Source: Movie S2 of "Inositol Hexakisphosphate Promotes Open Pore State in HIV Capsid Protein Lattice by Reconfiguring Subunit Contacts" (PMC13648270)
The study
The authors assemble flat, one-molecule-thick hexagonal lattices of purified recombinant HIV-1 capsid protein (CA) on mica and image them in liquid by high-speed atomic force microscopy (HS-AFM). They ask how the pore region at the centre of each CA hexamer behaves, and how pH and the metabolite inositol hexakisphosphate (IP6) affect it.

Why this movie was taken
It is part of the basic description of the lattice, following one hexamer over time. The condition is most likely pH 8 without IP6, as in the matching figure; the movie's own listing does not say. Single panel, no fluorescent marker: it is a topography map, where by the usual AFM convention brighter means higher (the whole height range in the study's movies is about 1.2 nm). The pore lies on the hexamer's sixfold axis, surrounded by the β-hairpins of the six subunits. The printed clock runs from 0 to 42.24 s over 34 frames, about 1.3 s each. Scale bar length is not stated for the movie; the matching figure uses 3 nm.

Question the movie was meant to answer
Does the surface shape of a single hexamer, including its centre, change over time, and if so how?

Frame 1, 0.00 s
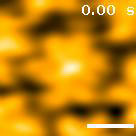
The central hexamer sits in an assembled capsid lattice with its middle raised, so at this moment its pore region shows no open depression. Six CA subunits form each hexamer. Their N-terminal domains make the ring, and their C-terminal domains, lower down, pair with those of neighbouring hexamers to hold the sheet together. The face scanned here is presumably the N-terminal one, the outside of a viral capsid.

In crystal structures, the six β-hairpins surround the axial pore and can pivot between open and closed arrangements that differ by about 1.1 nm at a hairpin residue [PMC10497533], above a ring of positively charged Arg18 side chains. Another flexible part of the outer face, the cyclophilin-binding loop [PMC4785225], lies farther out, toward the neighbouring hexamers. The Arg18 ring binds IP6, which stabilises the capsid, and nucleotides, which are thought to enter through the pore to feed reverse transcription. The movie asks whether this surface moves in a single hexamer, probably without IP6 to neutralise the arginines.

Here the highest point is a compact peak within about 0.2 nm of the sixfold axis, taking the roughly 9 nm hexamer repeat of CA crystals [PMC7850482] as the ruler. It stands on a broad, slightly uneven plateau. Deep gaps and shallower saddles separate it from six or so partly visible neighbours, as expected for linked hexamers. Hairpins gathered inward over the pore could make this peak, but a tip too blunt to enter a narrow pore, or hairpins moving faster than the 1.3 s frame, could also hide an opening. One frame cannot separate these.

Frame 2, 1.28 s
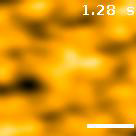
The top of the hexamer has changed shape within one frame. The single peak on the sixfold axis is replaced by an uneven crest, with one high spot about 0.6 nm off the axis, a second about 2.3 nm out over one arm of the ring, and a weaker shoulder opposite. The centre itself is lower than before, but there is no clear open pore.

The inner high spot lies within reach of the β-hairpins, each a flexible loop on its own subunit, so one or more probably tilted away from the axis. The outer spot is farther out than a hairpin tip would be expected to travel and more likely marks another N-terminal loop or helix end. Subunits moving separately would cost the surface its sixfold symmetry like this. The neighbouring hexamers keep roughly their positions, so the lattice has not rearranged.

Most gaps between hexamers look shallower while one stays deep. That probably reflects how well the tip tracked, so part of the central change could be too. The sideways-stretched spot could also be a loop that moved while the tip was crossing it.

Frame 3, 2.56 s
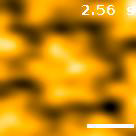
The hexamer has rearranged its upper surface again, but height has not returned to the sixfold axis itself. A compact peak now sits about 1 nm to one side, on the same arm that carried the outer high spot one frame ago. A second peak stands about 2.3 nm out on another arm, and a weaker rise lies near the rim on the other half. The axis is no higher than before. A slight dip about 1.5 nm from the axis is too shallow and too far off to call an open pore.

The gaps around the hexamer stay near their earlier places while the high spots change farther, and not all in the same direction, so drift alone does not explain the change. Individual N-terminal loops, including β-hairpins near the axis, probably shift separately and not together as a sixfold ring, although single loops are not resolved.

The surrounding gaps are now deeper, and the deepest is a different one. This supports variable tip penetration rather than a permanently missing subunit, so some of the surface change could still come from the tip.

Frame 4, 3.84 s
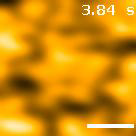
The hexamer has lowered its centre further, to roughly 0.25 nm below the opening frame if brightness follows height evenly. The compact peak about 1 nm from the axis is gone, as is the weaker rise near the far rim. The remaining height forms an uneven crest along one side of the ring, while the other half is flatter. The slight dip noted one frame ago persists and is a little wider and deeper, about as low as the shallowest gap beside the ring. It lies about 1.7 nm from the axis on the flattened half, so it is more likely a low part of the ring than an uncovered pore.

Several neighbours still carry high spots, and some look taller, so a general loss of image height does not explain the flattening. Probably some N-terminal loops on the flattened half, perhaps with β-hairpins near the axis, have moved outward or down while those under the crest stay raised, another uneven arrangement rather than a concerted opening.

The gaps change depth in different directions: those beyond the crest become shallower, while one beside the flattened half becomes deeper. Tip tracking therefore still contributes.

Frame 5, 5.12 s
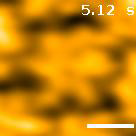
The hexamer has lost the higher part of its crest, leaving the most even top so far, and its axis has sunk to its lowest level yet. The high spot nearer the axis has merged into the plateau, while the crest's outer end persists as a rounded rise a little over 2 nm out on one arm. Only weak rises remain on the opposite side. If this is protein motion, one or more β-hairpins probably dropped or swung outward while the loops beneath the remaining rise stayed put for another frame, again without acting as a sixfold set.

Two faint dips flank the axis about 1.1 and 1.5 nm away, neither of them over it. They are shallow low parts of the plateau and do not show an opening.

Several neighbours have also lost height, so part of the flattening may come from imaging. The gaps along one flank deepen sharply while another beside the ring fills in, so tip penetration still varies. The surrounding hexamers nevertheless keep their arrangement, so the lattice remains intact.

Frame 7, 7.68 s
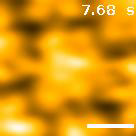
The hexamer has rebuilt height over its centre, going from its flattest top to one of its most raised in about 2.6 s. A peak stood within 1 nm of the sixfold axis by 6.40 s, together with a separate high spot out toward one rim. By 7.68 s the central peak remains, the rim spot is gone, and a broad, lopsided crest covers the centre. Several β-hairpins have probably moved inward or upward over the pore at different moments, though the movie cannot show that the rim spot itself moved inward.

The plateau dips have filled in, so the low centre was a passing state rather than a fixed opening. The axis sank stepwise over the first 5 s and recovered most of its height within one frame, which suggests reversible fluctuation.

Some neighbours also rise and several gaps look shallower, so tip tracking may exaggerate the change. One flank of this hexamer stays at plateau level beside the crest, however, which favours a local rearrangement within an intact lattice.

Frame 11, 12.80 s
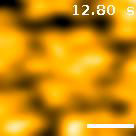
The hexamer keeps reshuffling its upper surface, and raised centres do not last. By 8.96 s the axial crest has collapsed, leaving a high spot near one rim. At 10.24 s a sharp peak returns near the axis, and by 11.52 s it has sunk while that same flank rises again, with a weaker rise opposite. Now height is spread over several modest rises around the ring, including a ridge from near the axis toward one rim.

The centre has therefore risen and fallen again, at no regular interval. Most arrangements last about one frame, so the surface loops, if they cause this, probably move faster than the scan can follow. The flank that rose at 8.96 and 11.52 s is also where the rim spot stood at 6.40 s. Three sightings hint at a favoured position there, about 2.5 to 3.4 nm from the axis and so more likely an outer N-terminal loop than a β-hairpin.

The gaps along one side are now the deepest seen there so far, yet the axis shows no comparable hole. The tip reaches deeper there without revealing an open pore, although a pore is narrower than those gaps and could still be missed.

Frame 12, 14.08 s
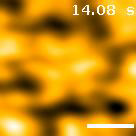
The hexamer keeps part of its surface arrangement for once, while height gathers inward. The ridge from near the axis toward one rim survives, but its highest part now lies at the axial end. The rise on an adjacent flank also persists, whereas the outer rise on the opposite side fades as a new one appears closer to the axis. Three rises now partly surround the centre, which stays near plateau level without a distinct pore.

Probably some β-hairpins stayed put while others tilted inward or rose, so not every position turns over within a frame. Three rises need not mean three hairpins, because individual loops remain unresolved.

The gap beside the fading outer rise deepens sharply and spreads, so better tip penetration could have trimmed that flank. Yet the gap on the opposite side becomes slightly shallower, several neighbours gain height, and the rises shift in different directions. Neither uniform drift nor a general change in image height explains the pattern.

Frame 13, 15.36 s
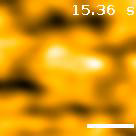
The hexamer has concentrated its height into two strong peaks joined by a raised bridge, so one half of the ring now stands well above the other. The rise on the flank persists in place for at least a third frame and grows taller. The ridge has moved its summit from the axial end back out toward the rim, while the rise that had just appeared near the axis has sunk into the plateau. Last frame's inward gathering was therefore brief.

The two peaks stand about 2.2 and 2.8 nm from the axis, so outer N-terminal loops are likelier sources than the β-hairpins themselves. Probably those under the persistent flank stayed raised while others tilted outward or dropped. Some positions seem to last several seconds while others change within a frame, though which subunits are involved remains unresolved. The bridge passes close to the axis, with only a very faint dip beside it and no open pore.

Several neighbours lose height as this hexamer gains it, favouring a local change. Gaps deepen on some sides and become markedly shallower on others, so uneven tip tracking may still exaggerate the contrast.

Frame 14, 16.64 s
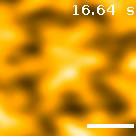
The hexamer has broken up its lopsided pair of peaks and raised a new summit between centre and rim. Both peaks and the bridge between them have sunk to low ridges, including the flank that had stayed raised for at least three frames, so that position was longer-lived but not fixed. The main summit now lies about 1.2 nm from the sixfold axis, on the half that was flat, with an arm running from it toward the rim. Some N-terminal loops probably dropped or relaxed while others, perhaps including a β-hairpin, rose on the flat half. The axis itself stays covered at about its previous height, with no open pore.

The ring now looks lobed, its ridges spreading from the centre, but the lobes are too uneven to assign to six subunits. Several surrounding gaps sharpen or deepen, one appearing where there was only a shallow saddle, while the previously deepest one fills in partly. The tip is therefore tracing the edges differently, which may exaggerate the lobes but does not readily explain the new summit.

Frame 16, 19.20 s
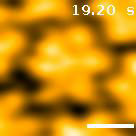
The hexamer has spread its height outward into arms without lowering its centre. By 17.92 s the off-axis summit has sunk and several arms of similar height meet over the sixfold axis, which is slightly higher than before. By 19.20 s the arms on one half end in distinct rises, another rise stands on an adjacent flank, and the opposite half stays low. Probably outer N-terminal loops rose on some subunits and dropped on others while the β-hairpins kept the pore covered. One arm toward the rim holds its place through all three frames, so again not every position turns over at once.

The outline now shows about six uneven lobes, the closest yet to six N-terminal domains, though single subunits and hairpins are still not resolved. The gaps on two sides have deepened strongly, so better tip penetration probably sharpens the lobes. Even so, the axis stays nearly as high as the arm-end rises, with only a shallow dip about 1.6 nm away between two of them, and no open pore appears, although a narrow one could still escape the tip.

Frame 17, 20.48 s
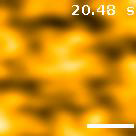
The hexamer has lost its spread-out arms after about one frame, leaving a curved ridge whose summit lies close to the sixfold axis. The axis itself has barely changed height. It stands out because the rises at the ends of the arms have sunk or merged into the ridge. Probably several outer N-terminal loops dropped while the structures over the pore, likely β-hairpins, stayed up. The rise on the adjacent flank stays nearly in place, so again only part of the ring changed, and the opposite half remains low. The shallow dip between two of the earlier rises has filled in.

The six-lobed outline has blurred. The very deep gaps on two sides have become much shallower, while those on the far side have deepened, so the sharp lobes seen one frame ago did depend partly on tip penetration. Shallower tracking could also hide a narrow pore.

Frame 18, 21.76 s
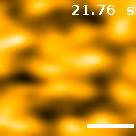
The hexamer has spread its height outward again, this time including the half that had stayed low for two frames. The summit near the sixfold axis is gone. A strong peak now stands toward one rim, a smaller one lies across the axis from it, and a new ridge crosses the formerly low half. The rise on the adjacent flank has faded. Probably some β-hairpins moved away from the axis while N-terminal loops farther out on the low side rose, so that half was in a passing state rather than missing subunits.

The gaps bordering the new ridge deepen and widen as the ridge rises, so shallower tip tracking cannot explain it, although sharper tracking may exaggerate its edge. Several neighbours also gain strong peaks, so part of the added contrast may come from imaging. The axis remains at plateau level between the rises: losing the central summit has again exposed no resolvable pore.

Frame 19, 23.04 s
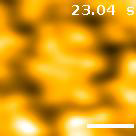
The hexamer now spreads its height around most of the ring, in its clearest hint so far of sixfold order. Five rises of nearly equal height stand around the axis at roughly 60° steps, and the sixth position is only plateau. They lie 2 to 3.7 nm out, so this is how six subunits would look if five held their outer N-terminal loops raised, although the loops are still unresolved and one frame could match by chance.

The strong peak toward one rim has weakened but kept its place, while two rises have grown on the half that was smoother. The ridge on the formerly low half has its summit farther along, nearer the rim. Probably several subunits changed height separately.

The axis is as high as the five rises, with low ridges meeting over it and no pore, so a near-symmetric ring need not look open. Two neighbours become very tall and the gap before them fills in, while a gap on another flank deepens, so uneven tip tracking probably shapes some rises.

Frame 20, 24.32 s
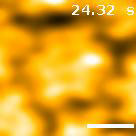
The hexamer has lost its near-sixfold ring after one frame and become strongly lopsided. One rise that was already present near the rim has grown into the tallest peak so far on this hexamer, while the two rises on one half have sunk toward plateau level. The sixth position, which was only plateau, now carries a clear rise about 3 nm out, so that subunit was probably present but lower. Probably one or two outer N-terminal loops rose sharply as others dropped, again independently.

The tall peak, the new rise and lower ridges now partly enclose a faint dip about 1.1 nm from the axis. It is far shallower than the gaps between hexamers, so it is no more than a hint of a less covered pore.

The gap bordering the flattened half has become very deep, so better tip penetration may have trimmed that side. The gap beside the new rise has largely filled in, so shallower tracking may exaggerate that rise.

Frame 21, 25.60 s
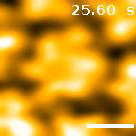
The hexamer has spread its height back into a ring, now with the centre below most of the rises, unlike the ring at 23.04 s whose centre was level with them. The very tall peak has dropped and broadened slightly inward. The flattened half again carries two rises, a small one appears farther out on the adjacent flank, and the low rise opposite has stretched into a ridge long enough to span two subunit positions. Probably several N-terminal loops rose as the tall one relaxed, so a ring-like arrangement can recur, though five unequal rises and a ridge do not establish six resolved subunits.

The faint dip has become a broader low area that reaches the axis, with its lowest point about 1.6 nm to one side. It still sits at plateau level, far above the gaps between hexamers, so it fits hairpins turned outward without showing an open pore.

Gaps on several sides deepen and neighbours gain peaks, so sharper tip tracking probably helps reveal the ring. The drop of the tall peak goes against that trend and is more likely local motion.

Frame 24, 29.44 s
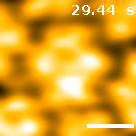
The hexamer holds its low-centred ring for a second frame, flattens, then rebuilds a lopsided crown. At 26.88 s at least five uneven rises surround a low area whose lowest point is about 0.6 nm from the axis, the best-centred dip so far. By 28.16 s most have sunk toward plateau level, and at 29.44 s four stronger rises stand up, the tallest broad and over the former long ridge. Probably several outer N-terminal loops dropped and rose again, some back near earlier positions, while at 26.88 s the β-hairpins may have turned outward or down.

At 29.44 s three rises and a bridge enclose a compact dip, more sharply bounded than before. It lies about 1.2 nm from the axis, which is itself under the bridge and higher than at 26.88 s, so this dip is unlikely to be the pore. A neighbour shows a similar rimmed low centre, so this form is probably not unique to this hexamer.

Several neighbours are lower than at 25.60 s, favouring local change. The tallest rises reach the top of the display range, however, so their flat breadth is not a true shape, and the gap beyond the largest has become shallower, so poorer tip tracking may exaggerate it.

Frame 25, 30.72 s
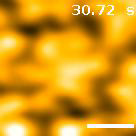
The hexamer has dropped its lopsided crown within one frame and drawn its remaining height inward. The broad, very tall rise has sunk to a low shoulder, and a bent ridge now runs from it past the estimated axis toward the rim where another strong rise stood. On the opposite half, two rises have given way to a single modest one between their former places. Probably several N-terminal loops dropped, while any β-hairpins near the axis stayed raised, since the axis keeps its height.

The sharply bounded dip beside the axis has lost its rim and merged into the plateau, so it lasted only one frame, and no open pore appears.

The gap beyond the collapsed rise has become very deep, which supports the earlier suspicion that poor tip tracking exaggerated that rise. Yet two neighbours bordering that side now carry very tall peaks, so the image has not simply lost height, and some of the collapse is probably local motion within a still-linked lattice.

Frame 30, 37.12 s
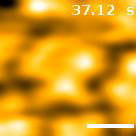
The hexamer has ended another spell of reshuffling with its height in two compact peaks on neighbouring parts of the ring. At 32.00 s a broad raised patch covered one side, with its summit on the axis, but it shrank to a ridge within a frame. By 34.56 s four or five uneven rises surrounded a plateau-level centre, so the ring-like arrangement recurred, again briefly.

One flank stays raised through all six frames, while its summit shifts between axis and rim. It is the arm that stayed high in every frame from 10.24 to 19.20 s, and it has carried height in nearly every frame since. That need not mean a stable loop: in the companion view of the wider lattice, most hexamers share the same tall arm on average, which sixfold subunits should not do, so the tip or scan direction probably favours it. Against that bias, the adjacent peak and the smaller rises turning over are better signs of local loop motion.

Now that flank and the adjacent peak face a low arc across a broad, shallow centre, with no open pore. The notch between the peaks is deep, so poor tracking does not readily explain them. The gap beyond the arc has largely filled in, however, so that side is probably traced less faithfully.

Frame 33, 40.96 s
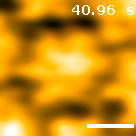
The hexamer has passed from two neighbouring peaks through a brief, uneven ring to another raised centre. By 38.40 s both peaks had weakened, and smaller rises stood around the rest of the ring. The gap beyond the low arc had deepened and the arc now showed separate rises, so it was probably under-resolved by the tip before. By 39.68 s one peak persisted while its neighbour sank and a rise grew across the axis. Now a broad patch covers the estimated axis, with an arm toward that opposite side.

Probably one or more β-hairpins leaned inward over the pore as others dropped, although the movie cannot show that the flank's peak itself moved there. The low centre was again temporary, and no open pore appeared.

The gaps beyond the arm's side are now very deep, so poor tracking does not readily explain the central rise. Those beside the former peak are shallower, however, and may broaden the patch there.

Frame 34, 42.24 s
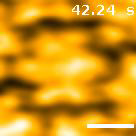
The hexamer ends the movie partly spread out again, with its central patch shrunk to a peak about 1.5 nm from the axis, on the arm that has been high for most of the movie. The patch's extension has sunk to a separate weak rise, while a curved ridge has grown on the opposite half, long enough to span two subunit positions and about 3 nm out. Probably some β-hairpins dropped from over the pore while outer N-terminal loops rose. The gap beside the remaining peak has deepened, so poor tracking may indeed have broadened the earlier patch. The gap beyond part of the new ridge is shallower, which may exaggerate that ridge.

Over 42 s, the hexamer repeatedly moved between raised centres, lopsided crests and uneven rings while its neighbours kept their places. One frame's pattern of rises hardly predicts the next, and the arms show no shared rhythm beyond changes in overall height. That favours local, largely uncoordinated, reversible motion at the top of an intact lattice, mostly faster than the scan, although tip tracking contributed throughout. No open pore was resolved, which does not prove that it stayed closed.

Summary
Six CA subunits form each hexamer. Their N-terminal domains make the ring and their C-terminal domains link it to neighbouring hexamers. In crystal structures, six flexible β-hairpins surround the axial pore above the Arg18 ring that binds IP6 and nucleotides. They differ by about 1.1 nm between open and closed forms [PMC10497533]. Other mobile loops, such as the cyclophilin-binding loop [PMC4785225], lie farther out.

Averaged over the movie, the hexamer is a six-armed star with a raised centre. In single frames it keeps reshaping its top while its neighbours hold their places. It begins with a peak on the sixfold axis (0.00 s), sinks stepwise to its flattest at 5.12 s, and raises a crest over the centre by 7.68 s. At 19.20 s it is lobed with the centre still high, at 20.48 s the arms have dropped, and at 23.04 s five near-equal rises surround an equally high centre. Rings around a lower centre follow at 25.60–26.88 s and 34.56 s. A raised centre returns at 40.96 s and has partly spread by 42.24 s.

Most arrangements last about one frame. Rises near the axis are probably β-hairpins. Those 2 to 3.7 nm out are more likely other N-terminal loops. They seem to move largely independently, faster than the 1.3 s scan follows.

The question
Yes, the surface changes, including the centre. The movie answers that part fairly clearly. The hexamer has a raised axial peak at 0.00 s, a broad crest at 7.68 s, a low-centred ring at 26.88 s, and a peak beside the axis with a curved ridge opposite at 42.24 s. Central height falls and returns several times, irregularly and usually without sixfold symmetry.

The "how" is answered only partly. Variable tip penetration changes the gaps throughout and surely shapes some rises, and single loops are not resolved. No open pore appears, but a narrow or brief opening could be missed. Without a comparison, the movie cannot address pH or IP6.

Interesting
1. One arm is high in nearly every frame from 10.24 s on. In the companion lattice movie (the same recording's first 22 s) most hexamers share that tall arm on average, and close neighbours share nearly the same asymmetry. A stable loop state on one subunit would not repeat across hexamers, so the tip shape or scan direction probably favours this side, though contact with the mica could also break the symmetry. Confidence: moderate. Test: rotate the scan direction, compare trace with retrace, and see whether the tall arm turns with it.

2. The pattern of rises is nearly forgotten from one frame to the next, yet the balance between centre and arms lasts longer. From 24.32 to 29.44 s the arms average slightly higher than the centre in every frame, whereas in the first half the centre is usually the higher. Still, the centre stays near plateau level. Hairpins may spend seconds biased outward without opening a pore the tip can enter, or the tip may simply be too blunt. Confidence: moderate for the spell, low for the cause. Test: simulate AFM images from open and closed structures with realistic tips, and scan faster across the axis.

3. Neighbours also change height, and one shows a rimmed low centre around 29.44 s. In the companion movie, overall heights rise and fall together about equally in near and distant hexamers, while central heights and surface patterns are almost unrelated. That points to shared imaging changes and gives little support for hexamers influencing each other. Confidence: moderate. Test: repeat the comparison on longer recordings, and weaken the C-terminal contacts.

